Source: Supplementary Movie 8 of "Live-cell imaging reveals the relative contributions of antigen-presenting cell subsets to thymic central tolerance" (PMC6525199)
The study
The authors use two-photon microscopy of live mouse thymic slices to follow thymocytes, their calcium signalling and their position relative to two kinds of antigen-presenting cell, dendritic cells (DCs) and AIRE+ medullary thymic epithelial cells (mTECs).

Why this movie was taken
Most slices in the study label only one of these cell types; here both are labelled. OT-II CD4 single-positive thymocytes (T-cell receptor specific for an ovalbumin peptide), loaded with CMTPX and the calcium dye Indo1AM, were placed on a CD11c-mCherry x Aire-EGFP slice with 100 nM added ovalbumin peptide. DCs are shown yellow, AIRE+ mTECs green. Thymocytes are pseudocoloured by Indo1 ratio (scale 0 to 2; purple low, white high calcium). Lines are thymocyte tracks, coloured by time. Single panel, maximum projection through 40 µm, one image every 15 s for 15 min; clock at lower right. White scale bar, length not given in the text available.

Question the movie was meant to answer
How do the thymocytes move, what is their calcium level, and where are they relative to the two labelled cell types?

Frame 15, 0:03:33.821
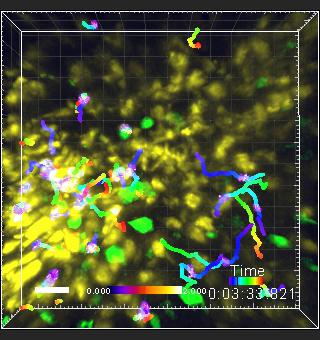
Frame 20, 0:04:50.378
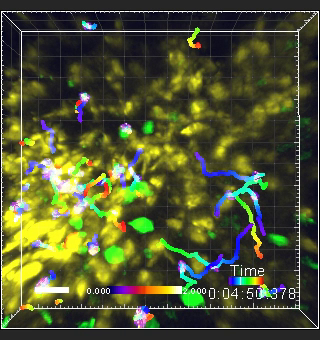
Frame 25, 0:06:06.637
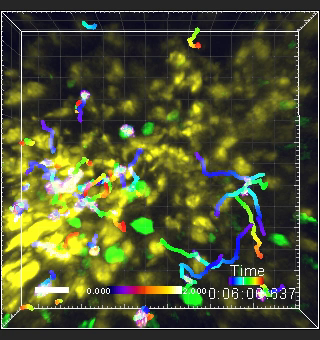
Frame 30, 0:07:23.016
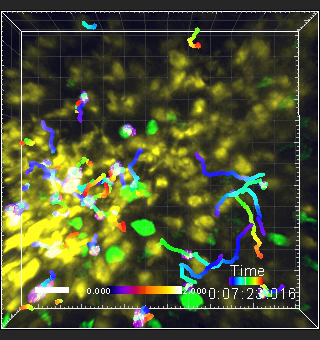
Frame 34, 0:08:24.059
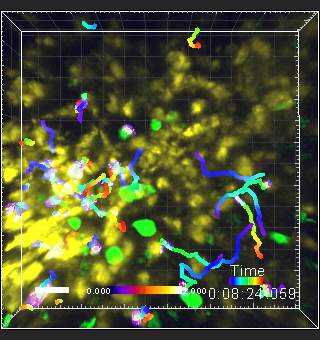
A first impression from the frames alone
One AIRE-EGFP+ body moves away from its neighbour, changes outline and fades while other mTECs stay nearly fixed. Seen: this small compact EGFP body barely moves for about the first 3 min. It then shifts steadily away from the isolated mTEC by roughly two thymocyte diameters and passes out of the close-up crop around frames 29-30. It becomes irregular and dimmer around frames 36-46, and no discrete bright body remains late on. The isolated mTEC and the large mTECs move far less, so simple sideways drift of the slice does not explain it. Known: mature mTECs are usually thought of as sessile, while thymic B cells and some haematopoietic cells can express AIRE, and phagocytes can take up EGFP from mTECs. Guess: it is a motile AIRE+ non-epithelial cell, a DC or macrophage carrying mTEC-derived EGFP, or a detaching or dying mTEC. If it moves, labelled AIRE+ partners in such slices are not all one stationary cell type. The notes do not mention it.

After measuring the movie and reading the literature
One AIRE-labelled cell drifts away and disappears
In a live mouse thymus slice, one round cell-sized body carrying the AIRE label moves at least 9 and up to about 16 µm past nearly stationary neighbours and then shrinks from view, but the movie cannot tell whether it is a crawling blood-derived cell, a loose dying epithelial cell or something else.

Three tests that would name this object, depth, lineage and viability, cannot be run on a projected movie. What follows is one seen event, in 1 of 33 green tracks.

The slice shows AIRE-EGFP cells in green and dendritic cells in yellow. Most AIRE+ cells stay nearly fixed for 15 minutes. One compact green body, 11-12 µm wide, starts beside an isolated mTEC holding a thymocyte. It creeps at about 1 µm/min, then from frame 27 moves at about 4 µm/min away from that mTEC. Its clean displacement by frame 34 is about 9 µm; 15-17 µm is the upper value, because the last part merges with a dim static green body. The median track moves 2.4 px, this one 19. Whole-field shift is at most 0.1 px, and four of six neighbouring yellow patches stay still. Against this, the patch above moved 4 px in the same interval, so some nearby material also moves. Displacement relative to most neighbours is real.

The body then shrinks. Between frames 34 and 36 its area halves, while its brightest pixels fall by 13-28% and partly recover. It forms a crescent against a fixed yellow blob and fades to background while a large mTEC stays bright. Sliding under a neighbour or out of the imaged depth fits best, but the rebound near frame 40 does not fit steady exit, and leak is not excluded. The blob gains little green, which disfavours engulfment.

Identity is open. No red in the body argues against an mCherry+ DC filled with EGFP. Size and brightness argue against an ordinary AIRE+ B cell. A loose or dying mTEC (about 37%) and a motile B cell or macrophage carrying EGFP (about 36%) are nearly tied; no consistent carrier was seen.

In other movies, Movie 4 has one smaller mover among 64 tracks; Movies 9 (37 tracks) and 2 (15) have none; Movie 5 is not testable. That is 1 of 3, possibly of another kind.

The paper tracked paths for thymocytes only, and Supplementary Fig. 2a shows this body unmarked. Figs 1, 4 and 6 plot no APC motion. AIRE-reporter+ B cells and EGFP transfer are already known, so the reader's broader point, that green may not be one stationary cell type, is plausible but anticipated and not shown here. No tracked thymocyte was seen attached to the body, so it gives no reason to doubt the contact counts. The raw stack, EpCAM, B220 and a death dye would decide.

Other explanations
1) Motile non-epithelial EGFP+ cell (AIRE-reporter+ B cell, or mCherry-low macrophage carrying EGFP): about 36%. FOR: directed movement at 1-4 µm/min past mostly still neighbours; reporter+ thymic B cells exist; the one Movie 4 mover is lymphocyte-sized. AGAINST for a B cell: 11-12 µm is large, and AIRE protein is found in only 2-3% of thymic B cells and well below mTEC level. Needs B220/CD19 and macrophage labels: not available.
2) CD11c-mCherry DC filled with EGFP: about 7%. FOR: EGFP transfer is known. AGAINST: no red in the body above its surroundings until it overlaps the fixed yellow blob.
3) Projection geometry alone, or local tissue shift: about 15%. FOR: no z data; the patch above moved 4 px in the same interval. AGAINST: one compact object of near-constant size for 34 frames; four of six patches still.
4) Engulfment by the yellow cell met at frames 36-41: about 5%. FOR: crescent at a yellow border. AGAINST: the blob gains little green: G minus R 4-12 levels in frames 37-44 against 0-5 before and 2-3 after; overlap also gives a crescent.
Whole-field drift and bleaching are rejected.

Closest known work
Nearest: PMC4510420 (opened in passages): AIRE-reporter+ non-mTEC cells in the thymus are B cells, with lower AIRE than mTECs. Same: an AIRE reporter is not exclusive to mTECs. Differs: no live motion in the passages read.
PMC8803313 (opened in passages): DCs take up fluorescent protein from mTECs; it cites cDC1 acquiring GFP in Aire-GFP mice, mostly by uptake of apoptotic bodies. Differs: our body has no red, and no live tracking was found there.
PMC3660248 (search opening only, a check, not opened): live imaging of thymocyte death and clearance. Differs: thymocytes.
PMC6525199 (opened): source, no moving AIRE+ cell reported.
Searches on AIRE+ or mTEC motility gave no direct match. Left as new: only the live displacement of one such body, of unknown identity.

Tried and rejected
Whole-field drift: at most 0.1 px. Bleaching: mTEC (143,224) flat, others lose at most about 30%. DC identity: no red. Visible carrier: not found in four of six patches; the patch above is equivocal.
Corrected by me: I had said the peak stays near 255 while area halves. That maximum included yellow pixels; measured inside the body, the brightest pixels fall 13-28% and partly recover. Area loss still exceeds dimming, but lysis or leak is only disfavoured, not excluded.
Engulfment: crescent attractive, but the yellow blob gains little green. I suspected bright green suppresses yellow in the renderer; colour-mixing tests did not settle it, so occlusion is not excluded. A track at (172,120) 'moving' 12.6 px is the tracker switching between merging bodies.

